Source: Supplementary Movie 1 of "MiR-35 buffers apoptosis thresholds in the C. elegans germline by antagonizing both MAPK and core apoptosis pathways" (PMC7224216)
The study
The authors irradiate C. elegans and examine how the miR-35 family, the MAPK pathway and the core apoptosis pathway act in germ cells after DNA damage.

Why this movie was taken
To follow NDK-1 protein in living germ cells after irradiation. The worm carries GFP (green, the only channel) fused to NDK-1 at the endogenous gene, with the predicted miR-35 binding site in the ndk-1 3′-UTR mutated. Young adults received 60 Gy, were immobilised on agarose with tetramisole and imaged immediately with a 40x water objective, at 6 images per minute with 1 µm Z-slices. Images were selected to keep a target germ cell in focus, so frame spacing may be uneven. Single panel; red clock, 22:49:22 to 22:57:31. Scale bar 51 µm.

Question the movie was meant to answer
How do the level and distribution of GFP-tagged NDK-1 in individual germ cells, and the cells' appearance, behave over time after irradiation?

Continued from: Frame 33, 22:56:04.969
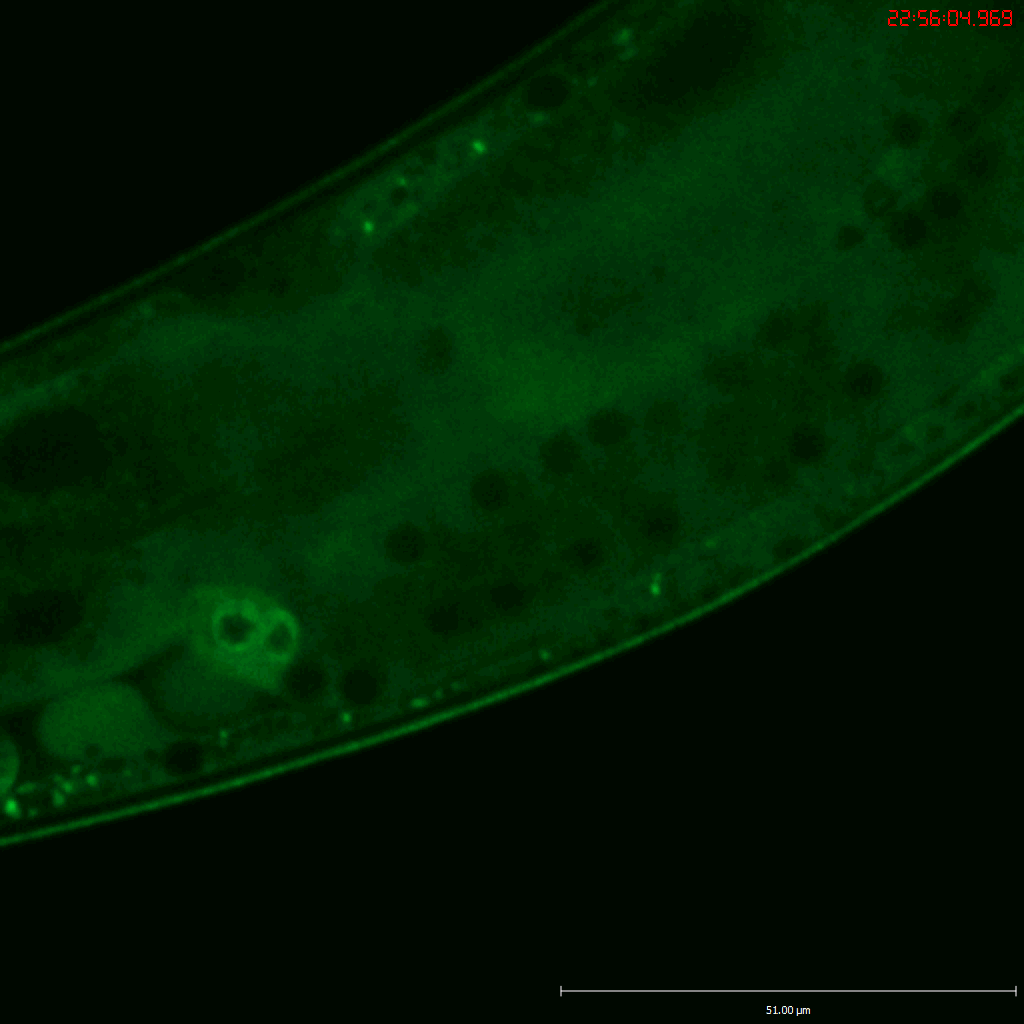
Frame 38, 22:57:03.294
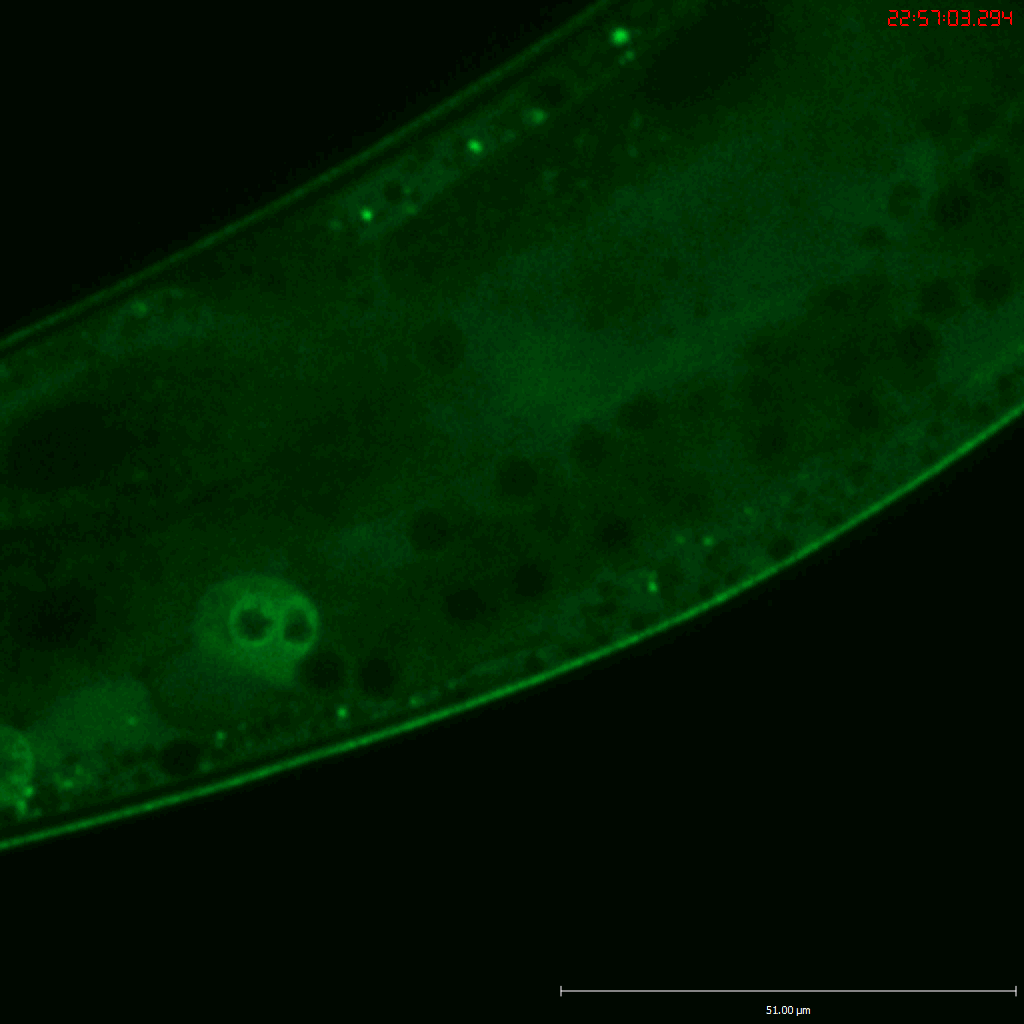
The two rimmed germ cells now appear to lie within a single rounded, NDK-1-rich body about 14 µm across. The surrounding cytoplasm gains a smooth, convex edge in the last 30 s, while the strip that joined it to tissue behind fades. This strengthens the case for sheath cytoplasm enclosing both cells, probably as engulfed or partly engulfed corpses, but a section through a shared germline compartment remains possible. Both rings and their partition persist for 58 s. The first cell's ring is broad and open again, so its earlier narrowing was probably due to an oblique section, and the pair turns slightly further. Neither centre shrinks, each staying near 3 µm, so degradation is not evident.

The oval body nearby dims and loses its outline, probably leaving the section.

Body-wall puncta barely move while the gonad slides, mostly in the second half: about 2 µm at the pair, 3-4 µm mid-arm and more beyond. This continues the passive stretch. Other visible germ nuclei stay round, and none gains a shell.

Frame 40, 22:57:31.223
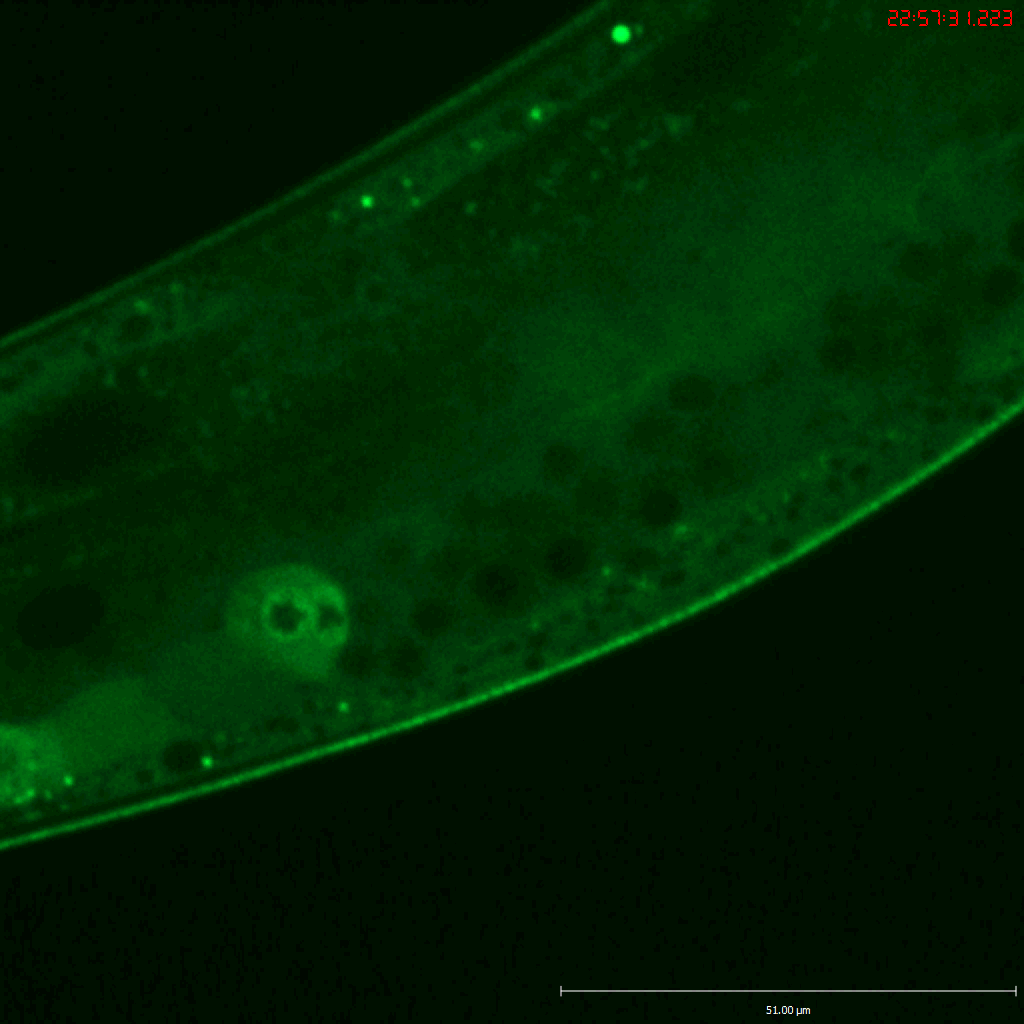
The paired rings remain inside one rounded, NDK-1-rich envelope and move with it as a unit, which supports two corpses held in shared sheath cytoplasm. A shared germline compartment, or a vacuolated somatic cell lying against the gonad, still cannot be excluded. The partner keeps a sharp rim around an angular, NDK-1-poor centre of unchanged size, about 3.3 µm. The first cell's centre becomes smaller and lopsided, but the two adjacent germ nuclei fade too and different gut and body-wall detail appears, so a changed section is likelier than collapse or digestion.

The gonad makes a larger slide at a fairly steady pace: about 4 µm at the pair and 5-6 µm mid-arm, while body-wall puncta barely advance, so passive stretch continues.

Over 8 minutes, NDK-1 stays concentrated around the first centre and becomes concentrated around the second, with no visible clearance. Clearance would not be expected yet: in other work germ-cell corpses last about 29 min on average (PMC3656144). Other visible germ cells keep round, NDK-1-poor nuclei without shells. Changing focus prevents a firm reading of absolute NDK-1 level, and the movie alone cannot attribute the event to irradiation or the mutated miR-35 site.

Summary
In this syncytial gonad, germ nuclei share cytoplasm, and sheath cells are known to engulf germ cells that die. At 22:49:22, NDK-1 fills the germline cytoplasm, is largely excluded from round nuclei, and forms a bright shell around one small, irregular centre at the gonad edge. The germ cell beside it then changes. Its cytoplasm starts level with the germline, reaches about 1.3 times it by 22:50:49 and about 1.8 times by 22:53:46, when the ring is closed. Its round centre narrows from about 4 to 3 µm and becomes irregular, while arm nuclei stay above 4 µm.

From 22:56:04 both rings appear within a shared NDK-1-rich body, sharply rounded by 22:57:31. Two corpses in sheath cytoplasm is my favoured guess, but their identity is unproven. The first centre stays near 3 µm, apart from brief changes that track the optical section. Neither cell is cleared, and the other visible germ cells form no shells. The gonad slides and stretches, moving the pair about 16-18 µm overall, partly through slippage of the worm and probably otherwise passively.

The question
The movie answers this partly. It shows distribution best: NDK-1 is concentrated around one centre from the start (22:49:22), around two by 22:53:46, and in a shared envelope by 22:56:04 and 22:57:31. Other germ cells keep diffuse cytoplasmic NDK-1 and round, NDK-1-poor nuclei.

The second cell is the best evidence on level and timing. Its relative NDK-1 rise is clear by 22:50:49, when its nucleus is still round; most of the narrowing comes afterwards. This fits NDK-1 rising before a germ cell dies. Its brightness holds while the germline dims more than twofold, so uniform bleaching is not enough, but accumulation and retention cannot be separated, and late changes of focus and display prevent a firm level. In another irradiated worm of this experiment, a germ cell near the gonad bend gains a similar halo over tens of minutes as its centre narrows from about 4.1 to 3.5 µm. Apoptosis and engulfment are not proven. With no unirradiated worm or intact miR-35 site for comparison, neither cause can be assigned.

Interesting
1. The second cell gains its rim within minutes of filming, beside one that already had it, and both end in one NDK-1-rich body about 14 µm across (22:57:31). Sheath cells around dying germ cells express NDK-1 (PMC3962447), and NDK-1 lies on phagosome surfaces during corpse clearance (PMC6819981), so the rim could be the sheath's; a shared germline compartment or a vacuolated somatic cell could look similar. Confidence is good for relative enrichment, moderate for the shared body and low for its identity. Sheath-membrane, germline-membrane and coelomocyte markers in full Z-stacks would distinguish them.

2. The first shell already exists when imaging begins. In other work, corpse numbers after 60 Gy are still approaching a plateau at 24 h (PMC3836707), so this may be physiological death or an unrelated structure. Confidence is high that it was there at the start and low about its cause. Imaging before and after irradiation, with *cep-1* and *ced-3* mutants, would test this.

3. A weakly NDK-1-positive lobe (22:53:46) and a smooth oval body growing from a bulge at the body wall (22:56:04) appear beside the pair. They may be somatic gonad, coelomocytes or tissue entering focus, and not necessarily engulfing cells. Confidence in any identity is low. Cell-specific markers with fixed-depth volumetric imaging would identify them.

